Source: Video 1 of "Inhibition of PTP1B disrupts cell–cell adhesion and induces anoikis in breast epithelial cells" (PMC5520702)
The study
The authors look at where PTP1B is expressed in human breast tissue and what happens to cultured breast epithelial cells, in monolayer and in 3D gel, when PTP1B is blocked by a small-molecule inhibitor or knocked down.

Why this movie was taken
To compare cell morphology over time under three treatments. D492 human breast epithelial cells grow as a flat culture in chamber slides. Three panels side by side, labelled in the frames: left, DMSO (solvent control); middle, CPT (camptothecin, 10 µM in the text, a known apoptosis inducer used for comparison); right, PTP1B inhibitor (dose for this movie not clearly stated). The images are greyscale transmitted light; no fluorescent marker is described. 20x objective, one image every 10 min; the printed clock (hr:min) runs from 00:00 to 49:50. Scale bar 100 µm. The file has 600 frames but about 300 distinct ones, so frames appear to be repeated.

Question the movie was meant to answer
How do the shape, attachment and number of D492 cells change over time under each treatment, and do the two drugs look alike or different?

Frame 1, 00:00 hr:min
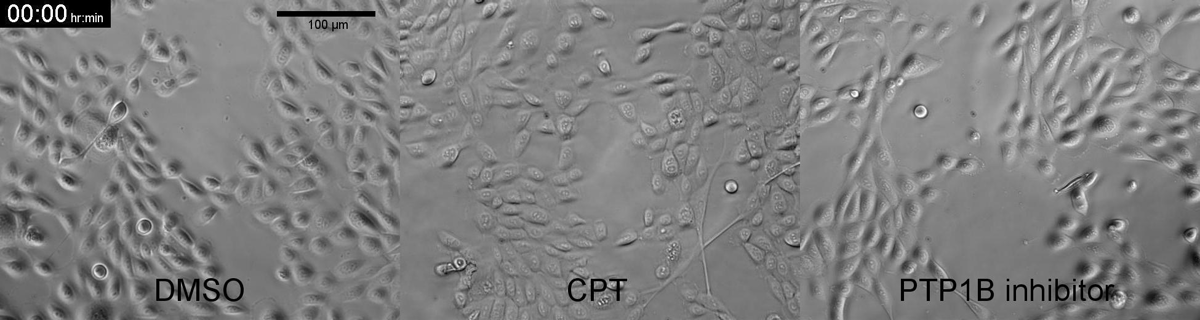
These are D492 cells, a human breast epithelial line with progenitor properties, growing as an adherent sheet. Each cell holds itself flat by balancing integrin adhesions to the substrate and cadherin contacts with neighbours against the pull of its actomyosin cortex. Growth factor receptors signal through tyrosine phosphorylation to sustain spreading, migration, survival and division. PTP1B removes phosphates from several such receptors, and in other cells it also acts on Src and on adhesion proteins, so blocking it could either boost growth signals or disturb attachment. Camptothecin works differently: it traps topoisomerase I on DNA, and replication forks that hit the trapped complexes break, so its killing should fall mainly on cells in S phase and take hours.

At the start all three cultures are subconfluent and mostly attached. Elongated or polygonal cells form loose groups around open substrate, and in the inhibitor culture some cells bordering a gap extend thin, flat margins into it. A few round, refractile cells appear under every condition; they could be in mitosis, poorly attached or dying, and one frame cannot tell. Several CPT cells look vacuolated or granular, but the fields differ in relief and focus, so I would not call this a drug effect. Each culture is best compared with its own start.

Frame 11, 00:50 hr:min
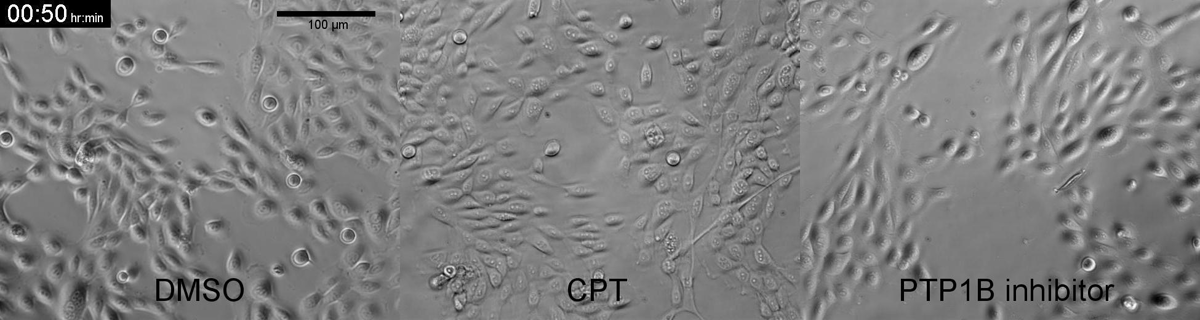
Several D492 cells are completing mitosis, and they do so in all three cultures. This settles part of the earlier doubt: some of the first round, refractile cells were dividing, not dying. In DMSO, two of them pinch into doublets by about 00:10 to 00:15 and their daughters flatten again. Another cell draws in, becomes a sphere by 00:25, splits by 00:40 and is respreading at 00:50. Rounding probably reflects adhesion release and a stiffened actomyosin cortex that makes room for the spindle; daughters then rebuild their adhesions.

A round CPT cell also becomes a pair by 00:10, and the isolated round cell under PTP1B inhibitor divides by 00:25, its daughters beginning to elongate. Cells already past S phase would largely escape camptothecin's replication damage, so early divisions do not argue against its action. DMSO now has the most rounded cells, probably more entering mitosis, but one field over 50 minutes cannot establish a treatment difference. Neither drug has yet caused widespread detachment.

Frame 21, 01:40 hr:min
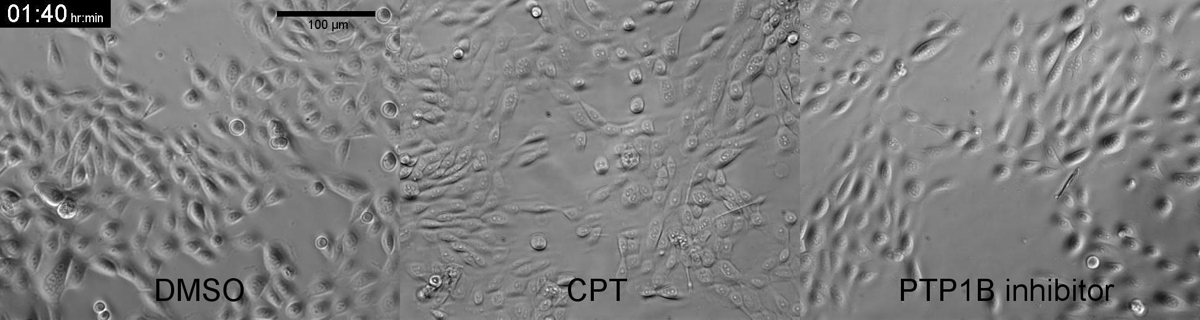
D492 cells are still dividing and rearranging in every culture, so neither drug has produced a recognisable wave of death. Under CPT, a round cell beside the persistently vacuolated one becomes a pair by 01:00, and a second divides by 01:15. These cells had probably finished S phase before camptothecin could break their forks, so the divisions say little about the cells still replicating.

In DMSO, more mitotic cells split between 01:00 and 01:05, and the small gap in the sheet narrows as bordering cells stream in. Neighbouring patches of the sheet move in different directions, so this is migration of the cells and not the field sliding past. A granular, refractile cell there stays round for about 40 minutes without forming a clean doublet; it is probably loosely attached or dying, a reminder that some damage occurs without drug.

The inhibitor-treated daughters stretch into spindles, so new adhesions can still form. A round cell there remains unsplit throughout, perhaps delayed in mitosis or poorly attached, and the wide gap stays open.

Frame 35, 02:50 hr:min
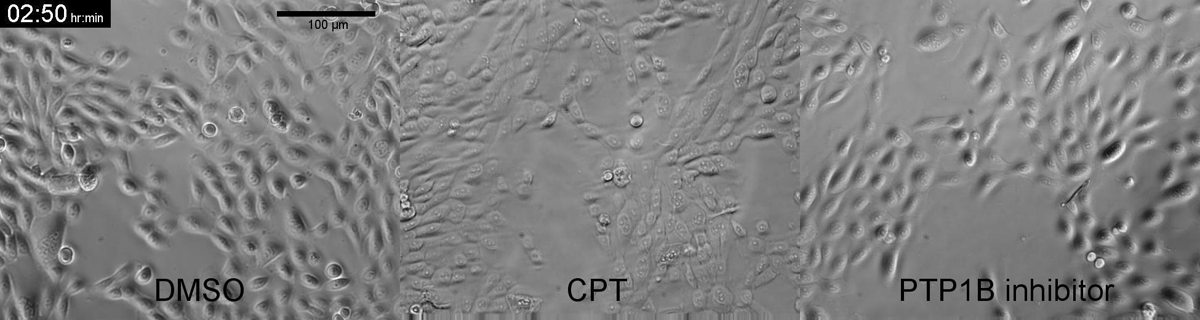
D492 cells in all three cultures still carry through division, and the inhibitor-treated cell left in doubt earlier now becomes a pair between 02:40 and 02:50. That favours slow mitosis over poor attachment. It had stayed round for nearly two hours, whereas a DMSO cell beside the gap goes from spindle-shaped at 01:50 to round at 02:00, pinches at 02:20 and has spreading daughters by 02:30. The delay could reflect trouble with spindle attachment or a drug effect, but one cell cannot show which.

Under CPT, a cell beside the vacuolated one and another farther out in the sheet form pairs by 02:25, probably having passed S phase before the drug acted.

The cultures already differ in motility: over these first three hours, inhibitor-treated cells move at about 12 µm/h, against about 39 in DMSO and 34 under CPT. Slower adhesion turnover could explain it, but fields may differ from the start. The DMSO sheet also reorganises: migrating cells fill one gap while another opens, so a gap here need not mean cell loss. The granular DMSO cell still neither divides nor spreads, which strengthens the case that it is damaged.

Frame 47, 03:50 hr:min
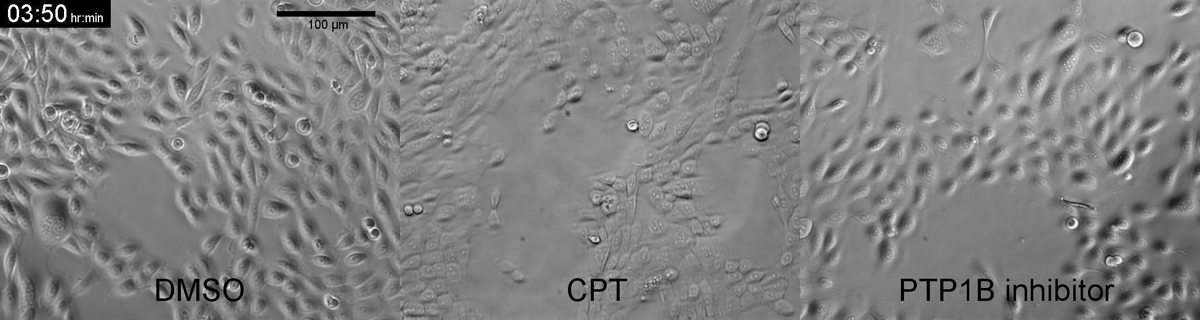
D492 cells keep dividing in all three cultures, and the clearest change under CPT is a loss of bridging contact rather than death. A cell spanning the CPT gap thins to a strand by 03:20 to 03:30, and by 03:50 the strand is gone and the gap is more open. Its anchors probably gave way to tension from cells pulling on either side. DMSO gaps also open, so this need not reflect camptothecin. A round CPT cell present from 03:10 is a pair at 03:50, so some cells still get through mitosis.

In DMSO, a cell bordering the gap is round at 03:00 and split by 03:10. The daughters beside the giant cell, which may be multinucleate, are already spreading at 03:00. The granular cell is displaced from the gap edge into the sheet without flattening, which fits weak attachment.

Under PTP1B inhibitor, another cell draws in at 03:40 and is spherical at 03:50, probably entering mitosis. There is no wave of detachment.

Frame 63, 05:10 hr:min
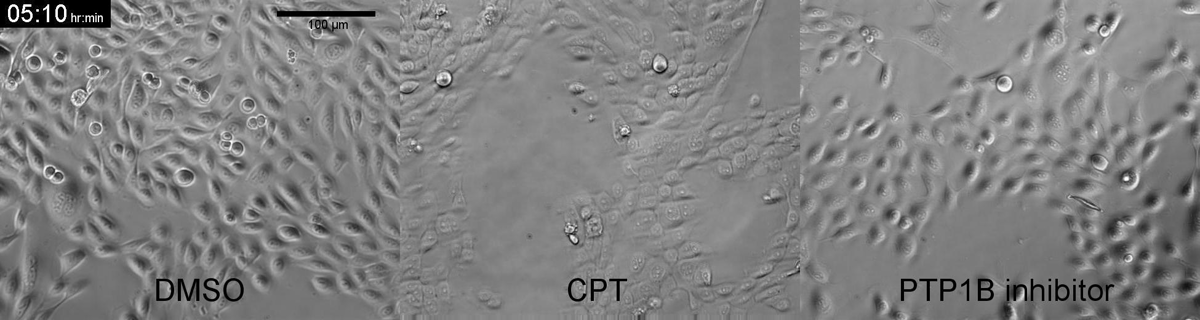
D492 cells go through a cluster of divisions in the DMSO culture while migrating cells fill much of its gap, the behaviour expected of a growing sheet. Beside the giant cell, a neighbour pulls in its margins at 04:30, is a sphere by 04:45 and a pair by 04:55, so cortical rounding and cleavage here take under half an hour. Another DMSO cell, at the gap edge, stays round and unsplit for about an hour, so the slow inhibitor-treated cell noted earlier is weaker evidence for a drug effect.

Under PTP1B inhibitor, a round cell becomes a pair by 04:05. Another draws in at 04:30 and is still an unsplit sphere at 05:10, and the wide gap remains open.

Under CPT, two more cells round up between 04:45 and 05:10, probably for mitosis. A long-round cell at the gap edge has become irregular and granular, and the vacuolated group looks more ragged. This could be early damage, but it remains local, without widespread detachment.

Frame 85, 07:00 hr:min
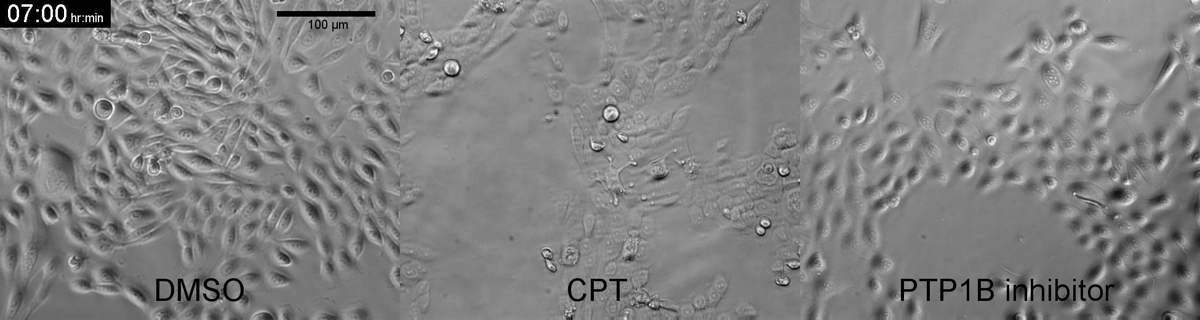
The clearest change under CPT is that some D492 cells round up and do not finish the job. The two spheres present at 05:10 are still single at 07:00 while the sheet shifts around them. This weakens my reading of them as ordinary mitoses: they could be held in mitosis by damaged chromosomes, or losing adhesion. More compact, refractile cells appear on the far side of the sheet, including a pair that may be daughters. The sheet there also thins into narrower bands as open substrate widens, probably through contraction and failing anchors, though migration could contribute.

Slow division is not specific to CPT. The long-round inhibitor-treated cell splits by 06:05, and its daughters flatten soon after; that culture remains attached around its wide gap.

In DMSO, two neighbours of the giant cell round at 05:45, split by 06:05 and are respreading by 06:40. Another stays round in the gap for over an hour. The giant cell's many nucleus-like compartments support multinucleation.

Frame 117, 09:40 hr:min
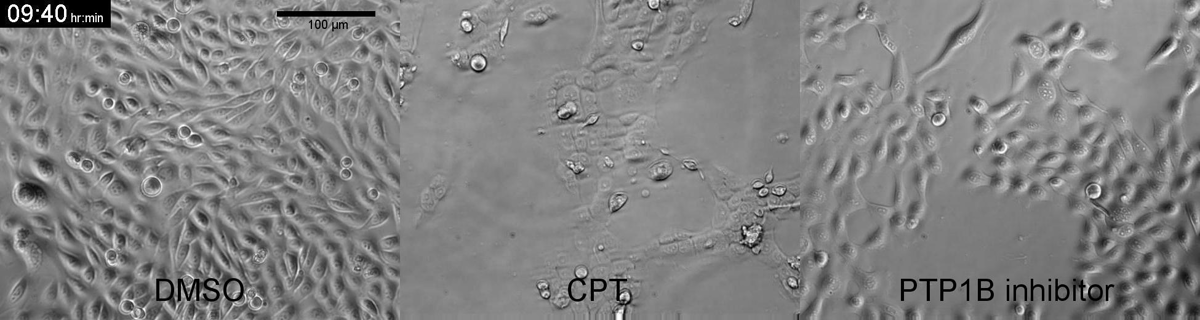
D492 cells under camptothecin now die one at a time, while the DMSO sheet closes. In the island near the inhibitor side, a cell bursts into blebs from about 07:30 and is a granular, blebbing mass by 07:55. A smaller cell beside one of the long-held spheres blebs by 08:15 and is a compact, pointed body by 08:50. Blebs thrown out by a contracting cortex, then shrinkage, fit apoptosis. The sphere itself, single since about 05:10, elongates at 09:00 and cleaves in two by 09:15, but the daughters stay round and pressed together. It was therefore a mitosis held for about four hours, probably because damaged chromosomes delayed anaphase; the other sphere is still unsplit. Around them the sheet thins to narrow strands.

Under PTP1B inhibitor, the bridge of cells over the wide gap thins and parts by 09:40, with a rounded cell at the break. Adhesion loss or simple migration could explain it; most cells remain attached.

In DMSO, cells streaming at about 40 µm/h and dividing leave almost no open substrate. The multinucleate giant cell rounds by 07:25 and furrows between 08:00 and 08:10, yet is one circle again by 08:15 and settles as a thick dome by 09:15. That fits failed cytokinesis in a polyploid cell, without any drug.

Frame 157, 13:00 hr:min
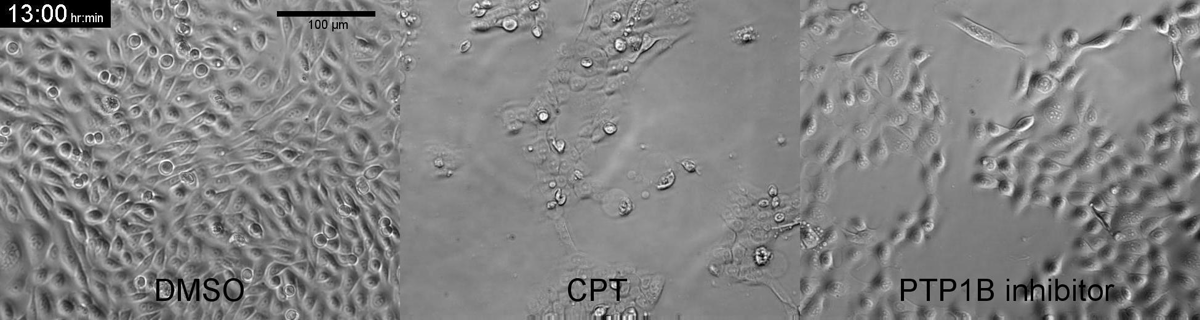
Camptothecin-treated D492 cells are losing their hold on the substrate across the field, and the first dead cells rupture. Pale blisters balloon within about five minutes from two shrunken cells, at 11:10 and 11:45; the mass that blebbed earlier is a smooth sphere by 11:05 and blisters at 12:10. Blebbing, shrinkage and then sudden swelling fit apoptosis followed by membrane failure, though transmitted light cannot prove the pathway. The second long-held sphere furrows at 11:15 and is two-lobed at 11:35, but one oval body again by 11:55, so about six hours in mitosis ends in failed cleavage. An isolated, well-spread cell shrivels by about 11:55, and the strand tying the basal cells to the island near the inhibitor side gives way by 13:00.

Inhibitor-treated cells mostly stay joined as chains and islands while a second opening widens. One rounds by 11:10, divides by 11:50 and its progeny begin to respread. Yet at the outer edge of the left island a cell blebs from about 11:55, so death has begun in single cells.

In DMSO, divisions and crowding pack a sheet that still streams at about 47 µm/h. One large sphere cleaves into three at about 10:00 and is a granular, irregular mass by 10:45: a multipolar division followed by probable death. The domed giant is carried out of view by the moving sheet.

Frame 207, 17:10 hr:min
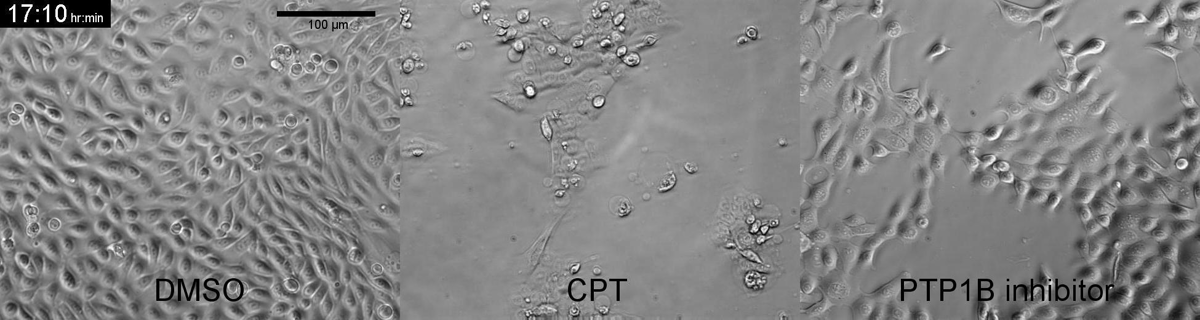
Camptothecin-treated D492 cells have moved from losing contact to dying piecemeal. A shrunken spindle near the first blistered cell balloons by about 14:15 and is compact again by 15:45, while the earlier blisters fade slowly around granular remnants that barely change. That supports rupture of cells already dead. The island near the inhibitor side loses its trailing strand and heaps into granular, refractile cells, while the basal group recedes. Failing adhesions under contraction, with apoptosis, fit best. Not every cell has gone: by 16:30 a spindle cell lies along the former central strand, still anchored.

Inhibitor-treated cells mostly stay alive and motile, but their chains loosen and scattered cells die. The blebbed cell at the edge of the left island never respreads, and another roughens near the larger sheet's tip from about 16:15. The left island pushes flat margins toward its neighbour from 14:25 to 15:45, yet only thin processes cross the opening by 17:10, and the chain arching over the far gap breaks into shorter groups. Weakened junctions or simple migration could explain this.

In DMSO, doublets show that division continues within the closed, shifting sheet. A few granular, refractile clusters sit among flat cells, probably dying cells being extruded by crowding, so background death persists without drug.

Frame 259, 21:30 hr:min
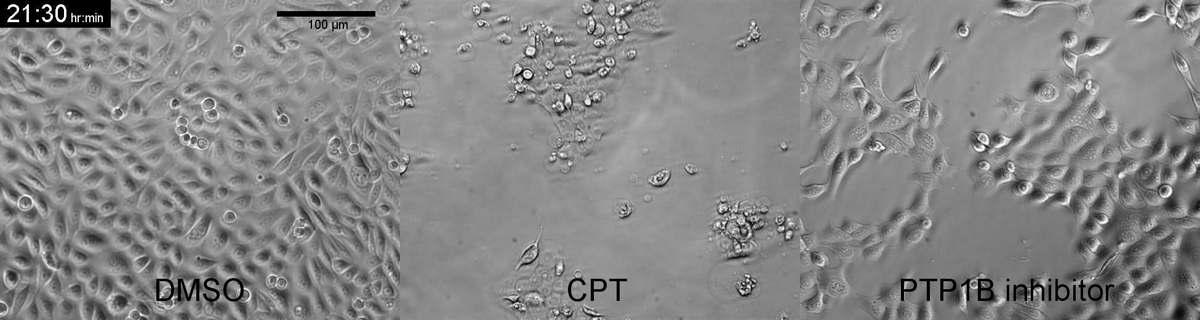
The remaining camptothecin-treated D492 cells lose their last long-range anchorage and contract into isolated heaps. The spindle cell I described as still anchored stays stretched until 19:00, then its body breaks into blebs at 19:10 while the tether still holds. Blebbing lasts about 40 minutes; by 20:00 the cell is a short, compact spindle and the tether is gone. In this cell, death began before the anchor was lost. The column above recedes too, and the island near the inhibitor side draws its flat skirt into a compact, granular mass by 21:30.

Most inhibitor-treated cells stay spread and joined, with openings unfilled, but cells at the larger sheet's tip die in turn. One blebs strongly from about 17:35 to 18:30 and ends as a small, bright body by 18:45; a second blebs between 19:45 and 20:15, and a third in the left island by 20:45. Their neighbours keep their shape, so killing is still scattered.

In DMSO, one unusually large cell is round at 18:35 and splits into two daughters at 19:05, which flatten side by side by 19:30. A large cell can thus still divide in two. The granular cells nearby persist without respreading, and the sheet's streaming slows to about 37 µm/h as it packs.

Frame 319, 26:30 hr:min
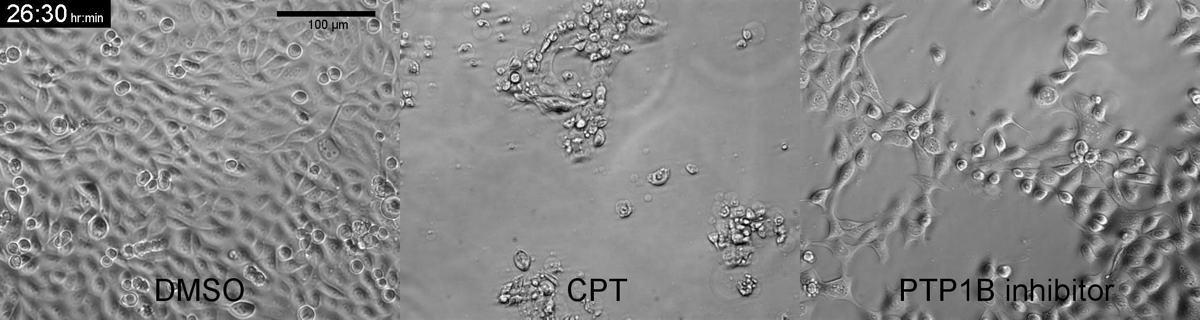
The DMSO sheet is now so crowded that rounded D492 cells accumulate on it faster than they settle back. Division continues: one sphere at 21:30 has probably become the pair seen nearby at 22:20, and fresh doublets appear through 26:30. But irregular, granular clusters increase from about 24:50, probably a mix of daughters short of adhesion space and dying cells being extruded. The sheet beneath stays closed and its streaming drops to about 22 µm/h, as expected when packed cells hinder one another.

Under camptothecin, the shrunken basal spindle loses its points by about 22:15 and only compacts further. The upper island pulls into strands around a bare centre, as contraction gathers cells along the few remaining attachments. Isolated remnants barely change, consistent with being dead.

In the inhibitor culture, death reaches inside the larger sheet. One cell blebs from about 22:25 and is a small, smooth sphere by 24:05; two broad neighbours bleb from about 24:45 and still do at 26:30, while flat cells around them point inward like spokes. Epithelia often close in this way around a dying cell, which suggests that surviving cells still adhere and pull. The sheet's tip, compact at 23:10, spreads into a looser line reaching toward the left island.

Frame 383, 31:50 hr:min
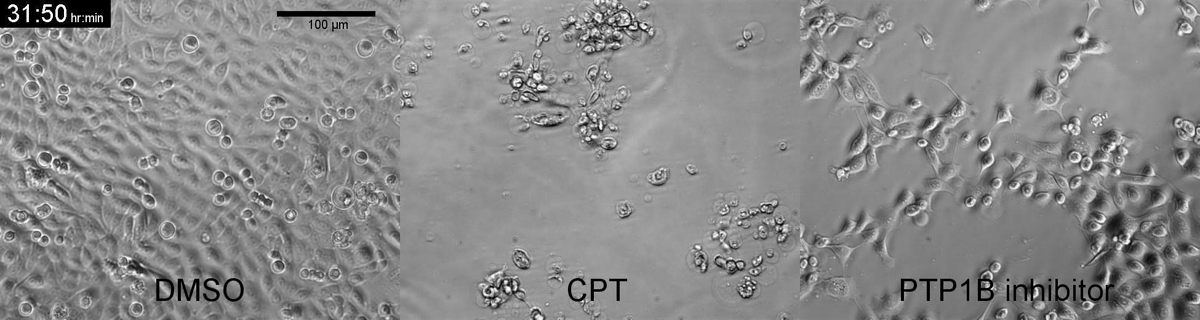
DMSO-treated D492 cells still divide in a crowded but intact sheet. Several spheres now carry a central bar (27:25, 30:05), probably a metaphase plate, so many rounded cells are mitotic, and pairs keep appearing. A large teardrop-shaped cell keeps its smooth outline through about 30:55; by 31:50 a granular, ragged mass lies near its place, probably the same cell dying abruptly. The sheet's slow flow leaves that match uncertain.

Under camptothecin, the ring of cells I described around a bare centre breaks by about 29:10 into separate clumps, the topmost heaping tightly. The island near the inhibitor side does the opposite: between 26:30 and 27:30 it falls apart into scattered remnants as a pale blister swells at its edge. Dying cells are apparently losing cell-cell cohesion as well as substrate anchorage, and contraction no longer holds that group together.

Inhibitor-treated cells still form a chain linking both islands, but the left island's descending column thins and parts by about 30:05. The two blebbing neighbours in the larger sheet become smooth spheres by about 29:50, so some of the round cells accumulating here are what remains after blebbing. New blebbing cells appear at the column's end by 29:05 and along the sheet's upper edge by 29:50, so death is spreading, though still patchy.

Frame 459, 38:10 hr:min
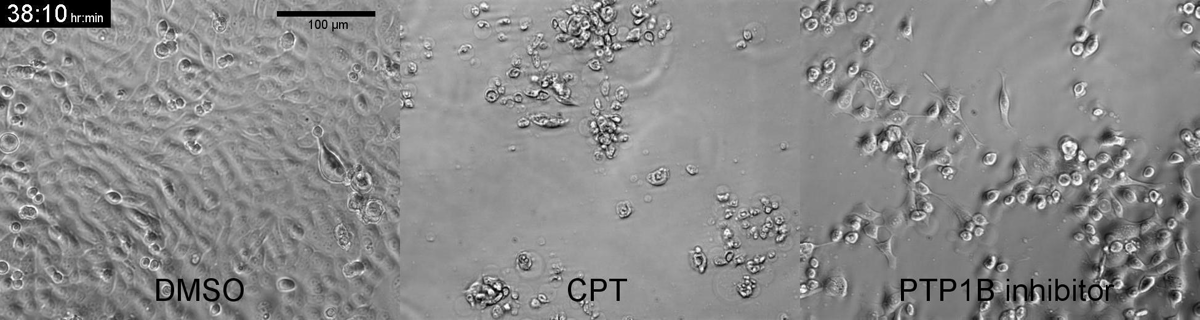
Deaths accumulate in the PTP1B inhibitor culture as its contacts loosen further. Inside the larger sheet, one D492 cell breaks into blebs at about 33:55, is a granular cluster by 35:00 and persists as a compact, blebbed remnant. Contraction tearing the membrane from a weakened cortex makes such blebs, so apoptosis is likely. The branched cell joining the arching chain to the sheet shows the order of events best: it blebs from about 36:55 while its processes still hold, lets go at its free end by 37:35 and is pulled onto the sheet's edge as a large, blebbed body by 37:40. Blebbing therefore came before release. The chain linking the islands contracts into knots of rounded cells. Yet a lone spindle stays anchored in the gap and many cells remain spread.

In DMSO, far fewer rounded cells remain at 38:10 over a closed, aligned sheet. Daughters probably settled, division slowed with crowding, or loose cells floated off. Movement has fallen to about 9 µm/h from more than 40 earlier, so the packed sheet has largely jammed.

Camptothecin-treated remnants barely change beyond slight loosening of the upper heap, suggesting most of its killing is over.

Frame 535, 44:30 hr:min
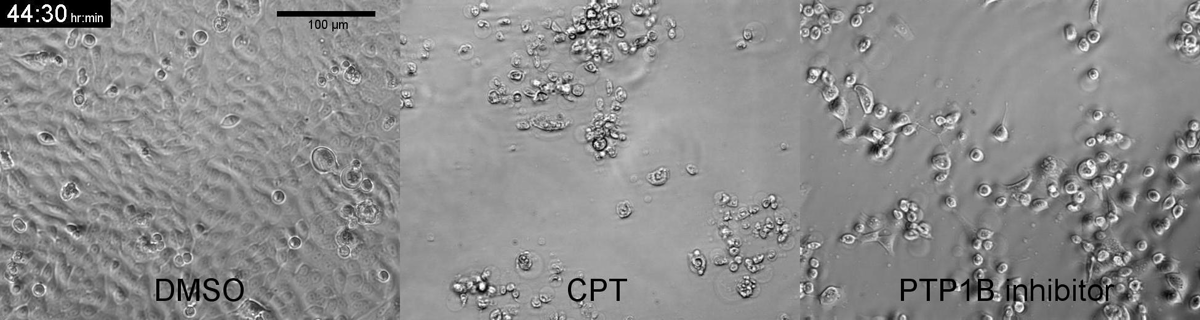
The PTP1B inhibitor culture keeps dying as its remaining spread D492 cells lose their hold. In the larger sheet, a branched cell withdraws its long process by about 41:20, and a polarised cell at the upper edge breaks into a row of blebs by 43:25. Two broad, flat cells shrink and turn granular, so strong spreading no longer protects against collapse. The large blebbed body, once the bridging cell, keeps changing its lobes for more than six hours, suggesting that its cortex still contracts long after blebbing begins. The lone spindle shortens to a tailed teardrop, and the left island's descending column parts between 43:25 and 44:30. Apoptosis is likely, but these cells do not all follow one order: some bleb while still held, others shorten without blebbing.

Camptothecin-treated remnants mostly stay fixed. The basal heap loosens, probably because dead cells no longer cohere.

The DMSO sheet stays closed with scattered rounded cells and moves at only about 6 µm/h. A large teardrop-shaped cell rounds by about 41:20 and remains undivided, perhaps in a polyploid mitosis or losing attachment.

